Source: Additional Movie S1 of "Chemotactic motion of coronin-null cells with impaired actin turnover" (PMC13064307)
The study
The authors place Dictyostelium discoideum cells in a gradient of the chemoattractant cAMP, released from a micropipette that can be moved, and compare wild-type cells with mutants lacking coronin A, a protein that regulates actin. They ask how the cells respond and how actin is arranged in them.

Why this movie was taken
It is the wild-type reference. Aggregation-competent AX2 cells (starved and pulsed with cAMP) express coronin-GFP (green) and mRFP-LimEΔ (red), a marker for filamentous actin. The four panels show, from left to right, bright-field, coronin, LimE (the LimEΔ marker) and the merge of the two. The micropipette holds 0.1 mM cAMP and is repositioned during filming; a white dot marks its tip in the fluorescence panels. Images are single confocal planes at the substrate-attached bottom of the cells. The printed clock runs from 0 to 189 s, about 1 s per frame. Scale bar 10 µm.

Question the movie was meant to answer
How do wild-type cells behave in a cAMP gradient whose source is moved, and where are coronin and filamentous actin in the cells over time?

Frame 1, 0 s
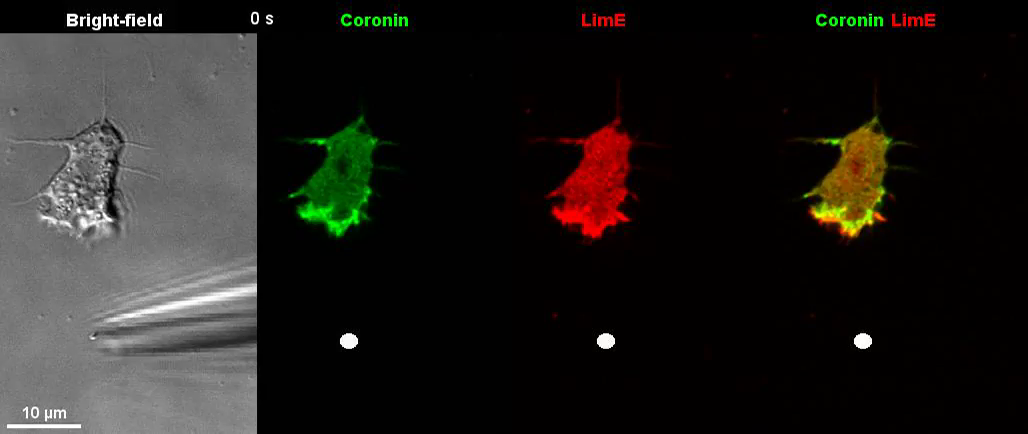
A single aggregation-competent Dictyostelium cell is already polarised toward the cAMP source, with its actin machinery concentrated at the edge facing the pipette tip about 14 µm away. In starved cells, it is known that cAMP binds G-protein-coupled receptors around the whole surface. The cell compares occupancy along its length, and Ras and PI3K signalling on the better-stimulated side drives Arp2/3-dependent actin branching there, while myosin II contracts the rear and flanks. Coronin binds filamentous actin and is thought to promote its turnover by debranching and disassembly, helped by cofilin and Aip1, so it tends to mark older networks. LimEΔ reports filamentous actin.

Here LimEΔ is strongest in the ragged, ruffled front, and coronin is enriched in the same region. In the merge, LimEΔ dominates the outermost tips and coronin lies mostly just behind, as expected if new filaments form at the membrane and coronin joins as they age. Coronin also marks the bases of thin processes at the flanks and rear, probably retraction fibres still attached to the substrate. The weaker signal elsewhere is probably cytosolic pool plus thin cortex.

Moving the pipette will test whether this front turns or is dismantled and rebuilt elsewhere, and in what order the two proteins follow.

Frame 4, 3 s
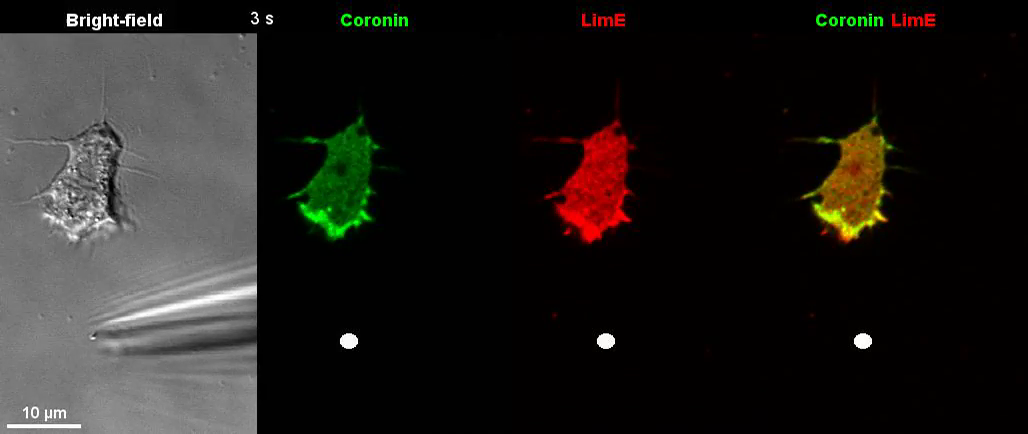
The cell is rebuilding the actin network at its front without yet moving its body much. The pipette has not moved, so this is steady-state turnover in a stable gradient. Within about 2 s, the notch between two front lobes fills with LimEΔ-positive actin, giving a more continuous band, while the edge nearest the tip advances only slightly. Rear, flanks and their thin processes hold their places, so the remodelling is largely confined to the stimulated side.

Coronin now follows more of this band: parts of the outer rim that were LimEΔ-dominated at 0 s show both markers, while LimEΔ still dominates the foremost tip. This fits coronin joining filaments within seconds of assembly, although membrane shifting in or out of the focal plane could contribute.

A small LimEΔ-rich, coronin-poor spot appears just ahead of the front. It is probably the tip of a young protrusion touching the substrate, joined to the cell above this confocal plane.

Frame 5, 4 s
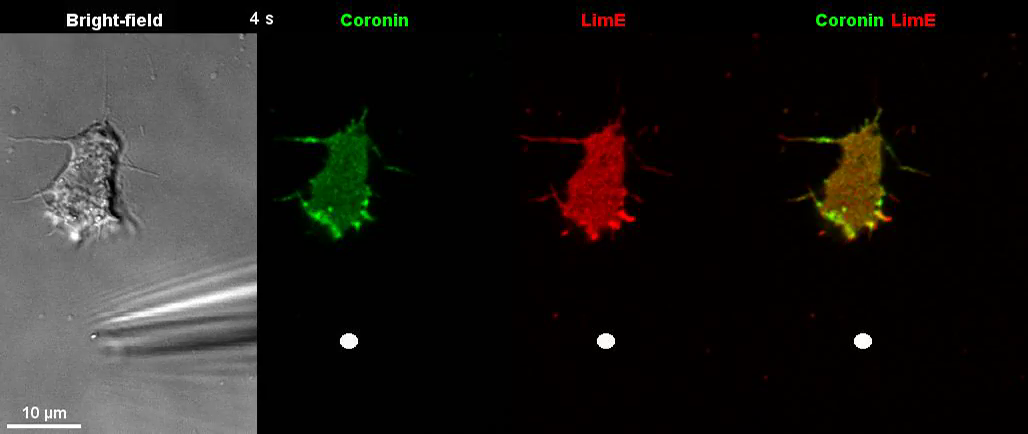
The confocal plane now probably lies closer to the substrate, so the frame mainly shows how the cell is attached. Thin LimEΔ-positive processes at both flanks, faint or missing a second ago, become traceable along much of their length while the bright-field outline barely changes. They are more likely standing retraction fibres coming into the plane than new growth.

In this lower plane, the continuous actin band at the front resolves into separate LimEΔ-rich foci, with coronin also patchier. The front therefore probably touches the substrate at a few protrusive points, with the rest of the network arching above. Some filament loss within a second is possible, but focus alone could explain the change, and it weakens my 3 s reading of the filled notch as pure assembly.

One short protrusion at the front corner is rich in LimEΔ and poor in coronin at its tip, consistent with young actin. The pipette has not moved.

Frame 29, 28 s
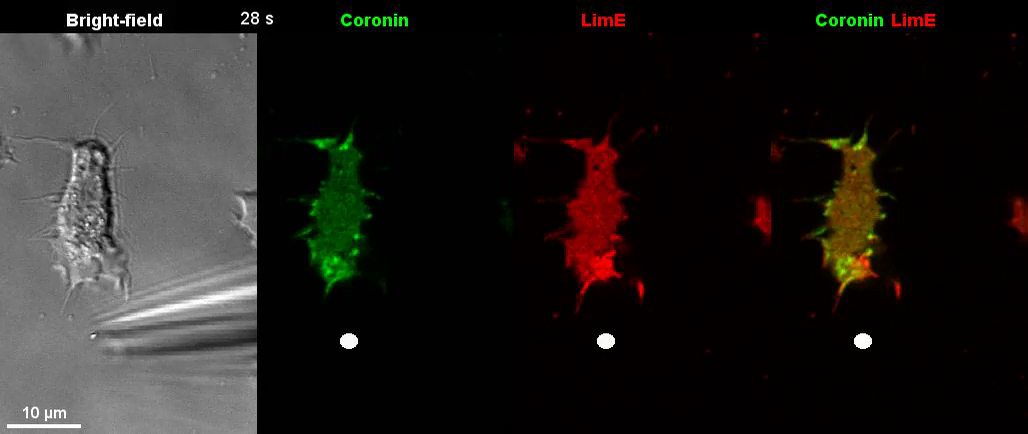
The cell is now crawling up the cAMP gradient: the front advances about 6-7 µm toward the still stationary tip while the rear follows by only about 2 µm, so the body lengthens and narrows. Actin assembly is probably pushing the front, with myosin II drawing in a rear still held by coronin-rich tethers.

The front advances by successive protrusions. By 12 s one bulge has a LimEΔ-rich, coronin-poor tip. By 16-20 s a narrow extension reaches further, with coronin along its base, and by 24 s this front has broadened. At 28 s LimEΔ still dominates the newest patch and thin distal processes, again fitting coronin's delayed recruitment.

In bright-field, the leading sheet extends past the actin seen in this plane, and a separate LimEΔ streak lies beneath its far corner. This supports an overhanging front touching down. A coronin-poor central zone at 8-24 s, probably the nucleus, disappears by 28 s as flank fibres return and both markers dim, so the plane has again dropped.

Neighbouring cells are entering the field.

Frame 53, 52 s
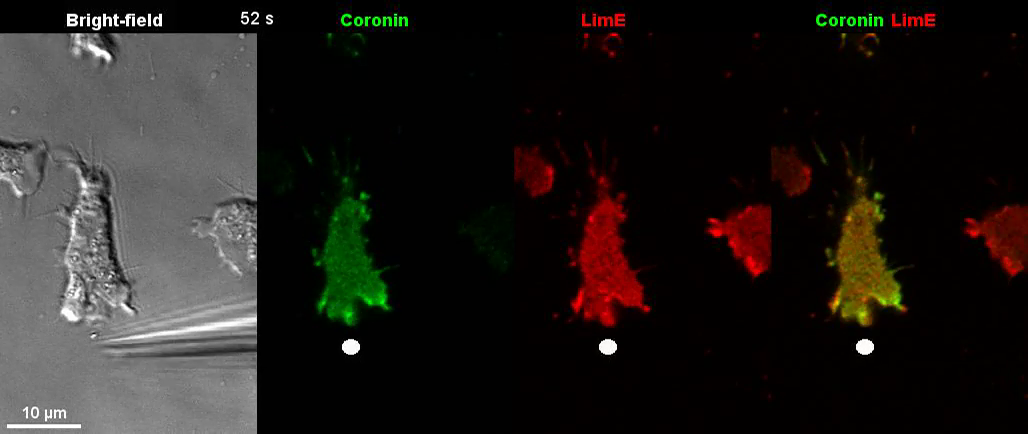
The cell keeps climbing the gradient, and its rear now comes off the substrate. The front gains about 5 µm, stopping roughly 3 µm from the tip. From 44 to 52 s the broad, coronin-rich rear foot thins into isolated fibres, so the attached edge jumps forward by about 7 µm while the bright-field tail still reaches behind it. Myosin II contraction has probably peeled the rear up, leaving retraction fibres attached.

Several protrusions compete at the front. The LimEΔ-rich patch of 28 s is strongly coronin-positive by 32 s, supporting recruitment within seconds, and the detached streak joins the cell as a curved process, supporting the overhang touching down. Fingers with LimEΔ-rich tips and coronin nearer their bases follow at 36-40 s. By 48-52 s the central one, facing the source, has broadened into a lobe.

The pipette is jogged along the cell's axis: it touches the front at 43 s, pulls back about 10 µm by 45 s and then returns close to it. The source stays ahead of the cell throughout, so this does not test reorientation, although the steepness of the gradient must change briefly. A neighbouring cell with little coronin-GFP also concentrates LimEΔ on its source-facing side.

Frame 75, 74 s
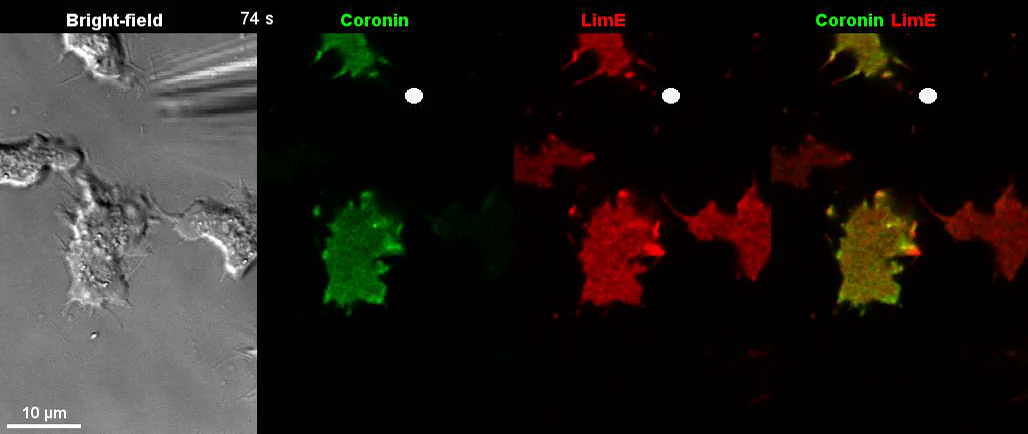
The cell answers the reversed gradient by shutting down its front and starting a protrusion elsewhere, rather than swinging the old front round. The pipette sweeps past the flank at 53 s, lies behind the cell by 56 s and settles diagonally off its old rear by 62 s. The old front loses its LimEΔ-rich edge by 58 s, while coronin there lasts about 4 s longer, as expected for a network that has stopped growing and is ageing. That front draws back 2-3 µm by 74 s, leaving short, coronin-bearing spikes. Small bulges appear at 56-59 s along the flank facing the new source. By 67 s they have become a broad LimEΔ-rich protrusion there, and at 74 s its foremost tip is coronin-poor, with both markers behind. Receptor-driven Ras/PI3K signalling has probably switched sides, with actin dismantled faster than a replacement is built.

The old tail's fibres fade from this plane, though bright-field still shows the tail reaching a neighbour. The cell above spreads LimEΔ-rich lobes at 59-63 s. Coronin is strong there by 67 s and both fade by 70-74 s, consistent with coronin accompanying network turnover. The neighbour on the flank side also grows a new source-facing protrusion.

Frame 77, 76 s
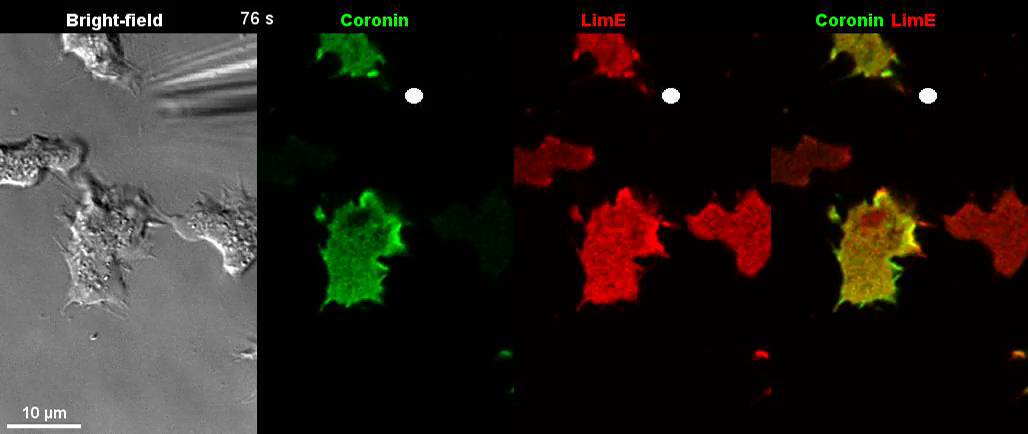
The flank protrusion facing the relocated source keeps its actin, and coronin now marks it more fully, while the cell body has not moved. At 74 s the foremost part of this protrusion was rich in LimEΔ and poor in coronin. By 76 s coronin lines most of its edge as a continuous band, leaving LimEΔ dominant only at a pointed outer corner and in a small streak just ahead. Coronin has probably joined the filaments, but the speed cannot be read from this pair of frames, because the confocal plane has almost certainly moved up. Both markers brighten by about 30% throughout the cell body, and a coronin-poor neighbour brightens too. A bulge near the old tail also carries both markers, so the flank is not the only candidate for a new front.

The higher plane also explains why the fibres of the two neighbours fade, although bright-field still shows the flank neighbour's process reaching this cell. A coronin-poor zone reappears in the half toward the old tail. LimEΔ persists there, which suits the nucleus better than a vacuole, since the smaller LimEΔ fusion probably enters nuclei more readily. The brief fluorescence dip in every cell at 75 s is an imaging effect, not actin loss.

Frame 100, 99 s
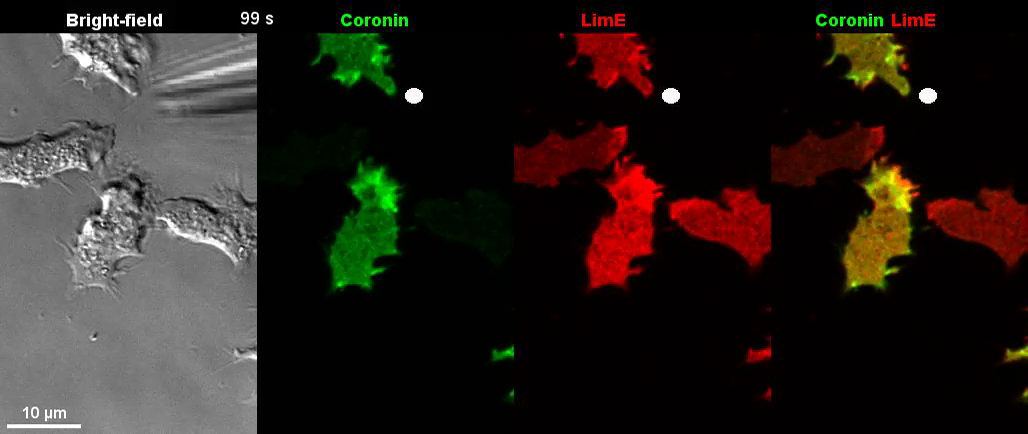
The cell has reversed its polarity: the winning front now grows from its old tail end, and the old front is becoming the rear. The flank protrusion stalls and is drawn in, while the bulge near the old tail takes over, probably outcompeting it for Ras/PI3K and Arp2/3 activity.

That bulge has a LimEΔ-rich, coronin-poor tip at 80 s. At 84-88 s its footprint is a separate patch, although bright-field shows it continuous with the cell, so it is probably an arched pseudopod touching down. It rejoins the body by 91 s with strong coronin, then widens quickly to 99 s. LimEΔ-rich spikes now lead and coronin fills the network behind. The front gains about 4 µm and the new rear retracts about 2.5 µm, probably through myosin II.

The cell above extends a process almost to the tip, and the neighbour near the new front also advances behind LimEΔ-rich edges.

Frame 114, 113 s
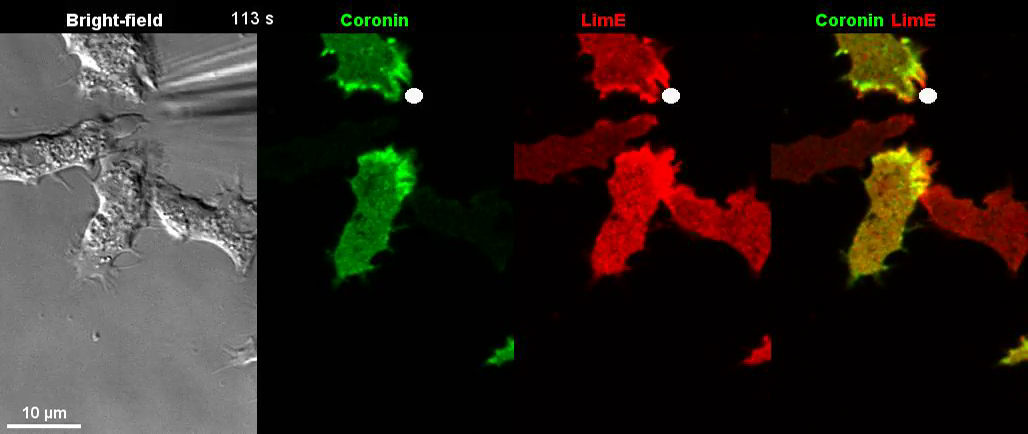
The cell is consolidating its reversed polarity: body contents flow into the new front, and actin assembly narrows to the side nearest the still stationary tip. The narrow waist behind the 99 s pseudopod widens as the old front slims and draws in by about 1 µm, probably through myosin II, and the coronin-poor nuclear zone comes to lie close behind the new front. The leading edge comes about 3 µm nearer the tip, veering around the neighbour ahead.

At 99-101 s coronin fills the whole pseudopod. By 111-113 s it has fallen to body level in the interior and persists mainly along the source-facing edge, with LimEΔ-rich, coronin-poor tips outside. The older network was probably dismantled within about 10 s, consistent with coronin's proposed turnover role. The rear flank spikes leave this plane, but bright-field still shows a loop there, so some have probably lifted rather than retracted.

The cell above fuses separate LimEΔ-rich patches into a broad front reaching the tip. One neighbour extends a finger toward it, while the other touches this cell's front flank from 108 s.

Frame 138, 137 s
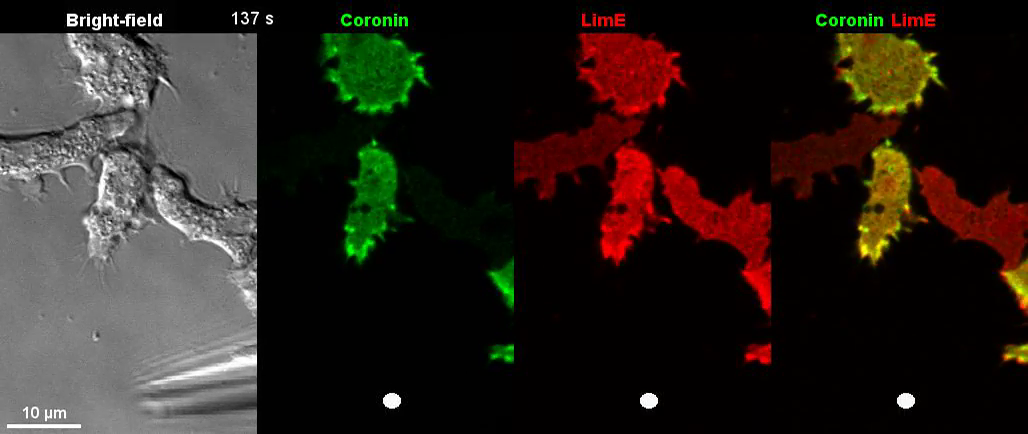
The cell is being reversed a second time: its current front is switching off, and actin is re-forming at the end that first led, now facing the source again. The shutdown begins before the pipette moves. By 117-121 s the source-facing lobe beside the neighbour shrinks to LimEΔ spots, perhaps retracting on contact or lifting from this plane.

The pipette moves at 123-125 s to the opposite side, about 18 µm beyond the end that first led. A coronin cap persists at the end now facing away until about 129 s, after LimEΔ has faded there, and then shrinks to a spike, probably a retraction fibre. The opposite end draws in by about 2.5 µm. The footprint shrinks by about a third between 113 and 133 s, at steady body brightness, so the cell is probably loosening its substrate contact while it lacks a strong front. By 133-137 s foci of both markers and a LimEΔ-rich flank process appear at the source-facing end, without advancing yet.

The cell above rounds up and loses its front, with coronin outlasting LimEΔ at the edge at 129 s, as expected for an ageing network. The left neighbour grows projections on its new source-facing side.

A round void lacking both markers, small at 113 s, swells to about 1.7 µm across by 136 s, probably a filling vacuole.

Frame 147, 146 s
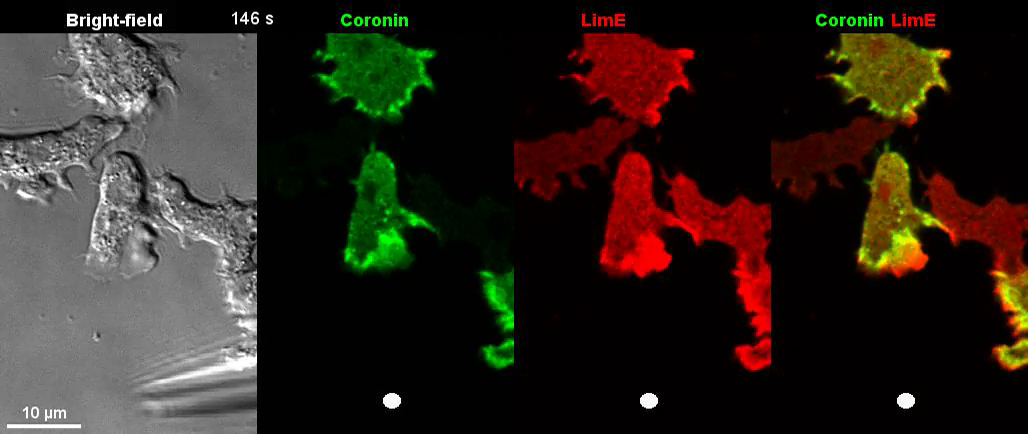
The cell completes its second polarity reversal by launching a real pseudopod from the end facing the source. About 15 s after the pipette moved, the scattered foci of 133-137 s give way to one dominant site. By 140 s LimEΔ strengthens along the source-side flank near the tip, and by 142 s it forms a compact wedge with coronin mainly at its base. The wedge then expands to a lobe reaching roughly 4 µm out by 146 s, and the attached footprint regains most of the area it had lost. Bright-field shows the lobe smooth and granule-free, as expected of a dense Arp2/3-built network excluding organelles.

Coronin fills the inner half within about 2-4 s, leaving a LimEΔ-rich outer rim, again suggesting it joins ageing filaments. The flank process beside it also gains coronin by 146 s.

The former front is now a smooth, rounded rear, drawn in about 1 µm, probably by myosin II. The presumed vacuole, after filling for about 25 s, collapses within about 4 s by 140 s, which suits contractile-vacuole discharge, although movement out of the plane is not excluded. The cell above starts a small LimEΔ-rich, coronin-poor protrusion on its source-facing edge, and another cell advances from the side.

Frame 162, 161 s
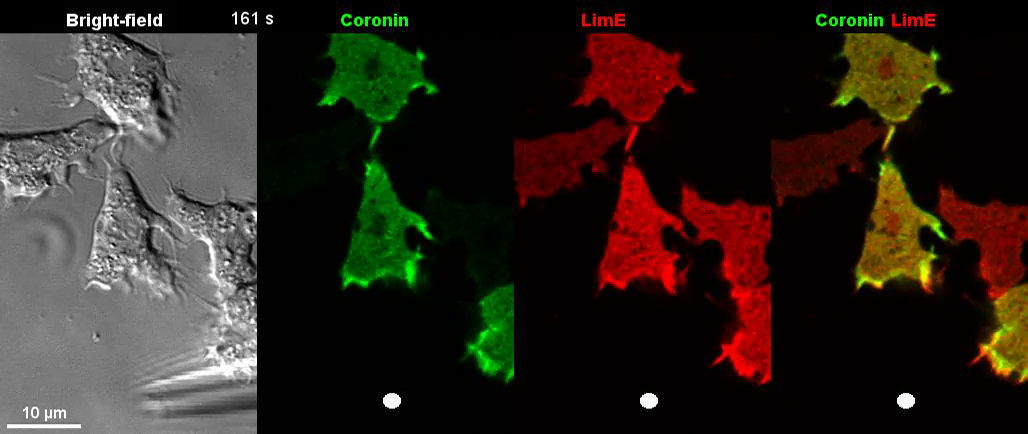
The cell spreads its new pseudopod into a broad front facing the source, and actin assembly moves between sites along it. The wedge of 146 s dominates only briefly. By 151 s its lobe has broken into LimEΔ-rich spikes, while the opposite front corner gains a strong band of both markers that lasts to about 154 s. A faint LimEΔ haze between the corners to 158 s suggests that part of the sheet arches above this plane.

By 156-161 s LimEΔ falls toward body level behind the edge and coronin narrows to the rim, so the network is probably turning over. The front gains about 2 µm, and the rear tapers and draws in just over 1 µm, probably pulled by myosin II against its tether.

A LimEΔ-rich rod appears between this rear and the cell above at 154 s, and coronin catches up by 161 s. Coronin rules out the left neighbour as its likely source; it is probably a process of the upper cell. The cell at the side flattens its ragged LimEΔ-rich edge, leaving spikes toward the source.

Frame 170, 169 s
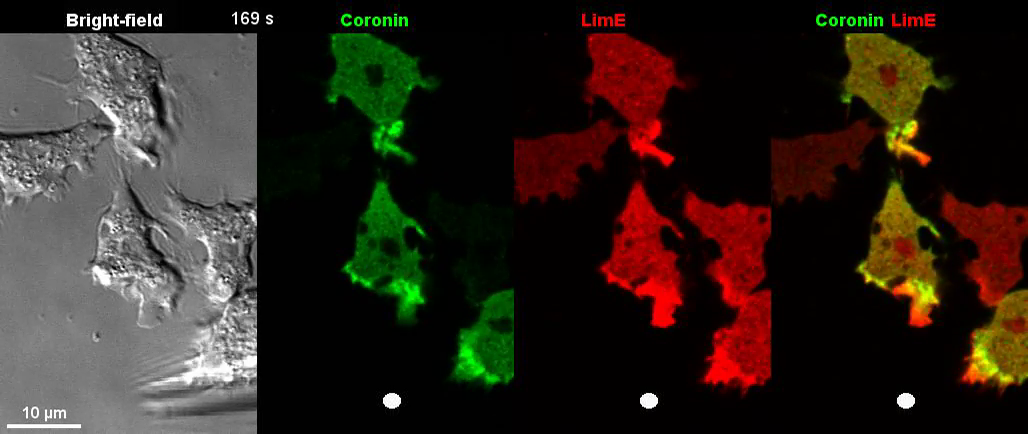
The cell concentrates actin assembly at one front corner and launches a large pseudopod toward the stationary source, so that corner now leads. A narrow LimEΔ-rich finger there at 164 s widens by 166 s, then surges into a smooth, granule-free lobe, for a total gain of 4-5 µm by 169 s. Coronin fills the base while LimEΔ dominates the tip, again consistent with coronin joining older filaments. The opposite corner keeps both markers but draws back slightly, so its remaining actin is not driving advance. The rear retracts about 3 µm, probably by myosin II contraction.

In the cell above, the single rod is joined by others at 164-166 s, and by 168-169 s they merge into a bright cluster beneath its newly pointed edge, with a LimEΔ-rich bar leading. This supports an upper-cell pseudopod touching down in separate patches; its coronin-marked flank spikes fade meanwhile. The cell at the side replaces its spikes with a broad LimEΔ-rich front.

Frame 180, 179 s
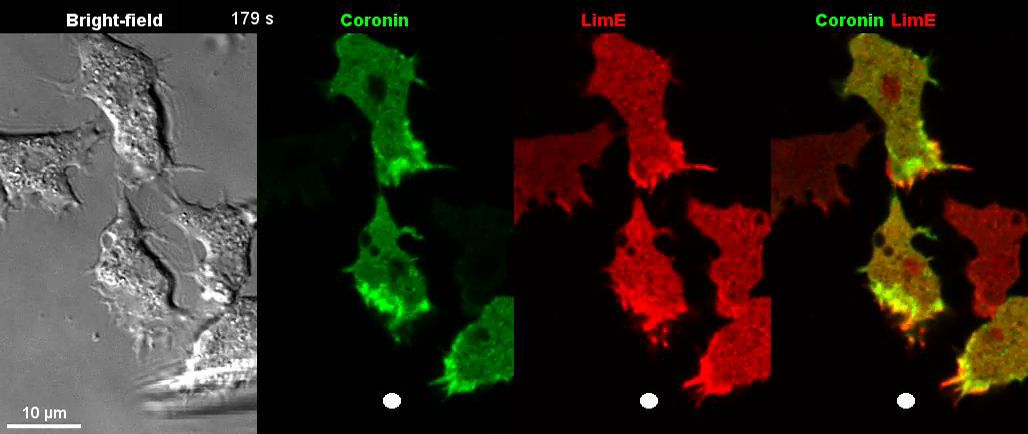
The cell spreads actin assembly back across its whole source-facing front, while the distal part of the pseudopod launched at 169 s arches off the substrate and touches down further ahead. From 171 s that distal part dims in both markers, leaving an out-of-focus LimEΔ haze and, by 173-174 s, one detached LimEΔ-rich focus, while its coronin-rich base stays bright in the plane. Bright-field still shows a fringed sheet there, so lifting probably explains much of the loss, although disassembly may contribute. By 179 s several foci mark the advancing edge, 2-3 µm beyond the lobe's earlier reach, with only faint coronin. Both markers now fill the former gap between the front corners, so neither corner leads alone. The rear draws in by about 2 µm, probably through myosin II. In the rear half, round voids lacking both markers swell, probably vacuoles filling again.

In the upper cell, the separate patches join the body through a widening neck, confirming touchdown of one pseudopod. Its new front carries LimEΔ-rich spikes with coronin behind and nearly meets the first cell's tail, perhaps beginning head-to-tail alignment. The cell beside the pipette trades its broad, ragged front for a LimEΔ-rich point.

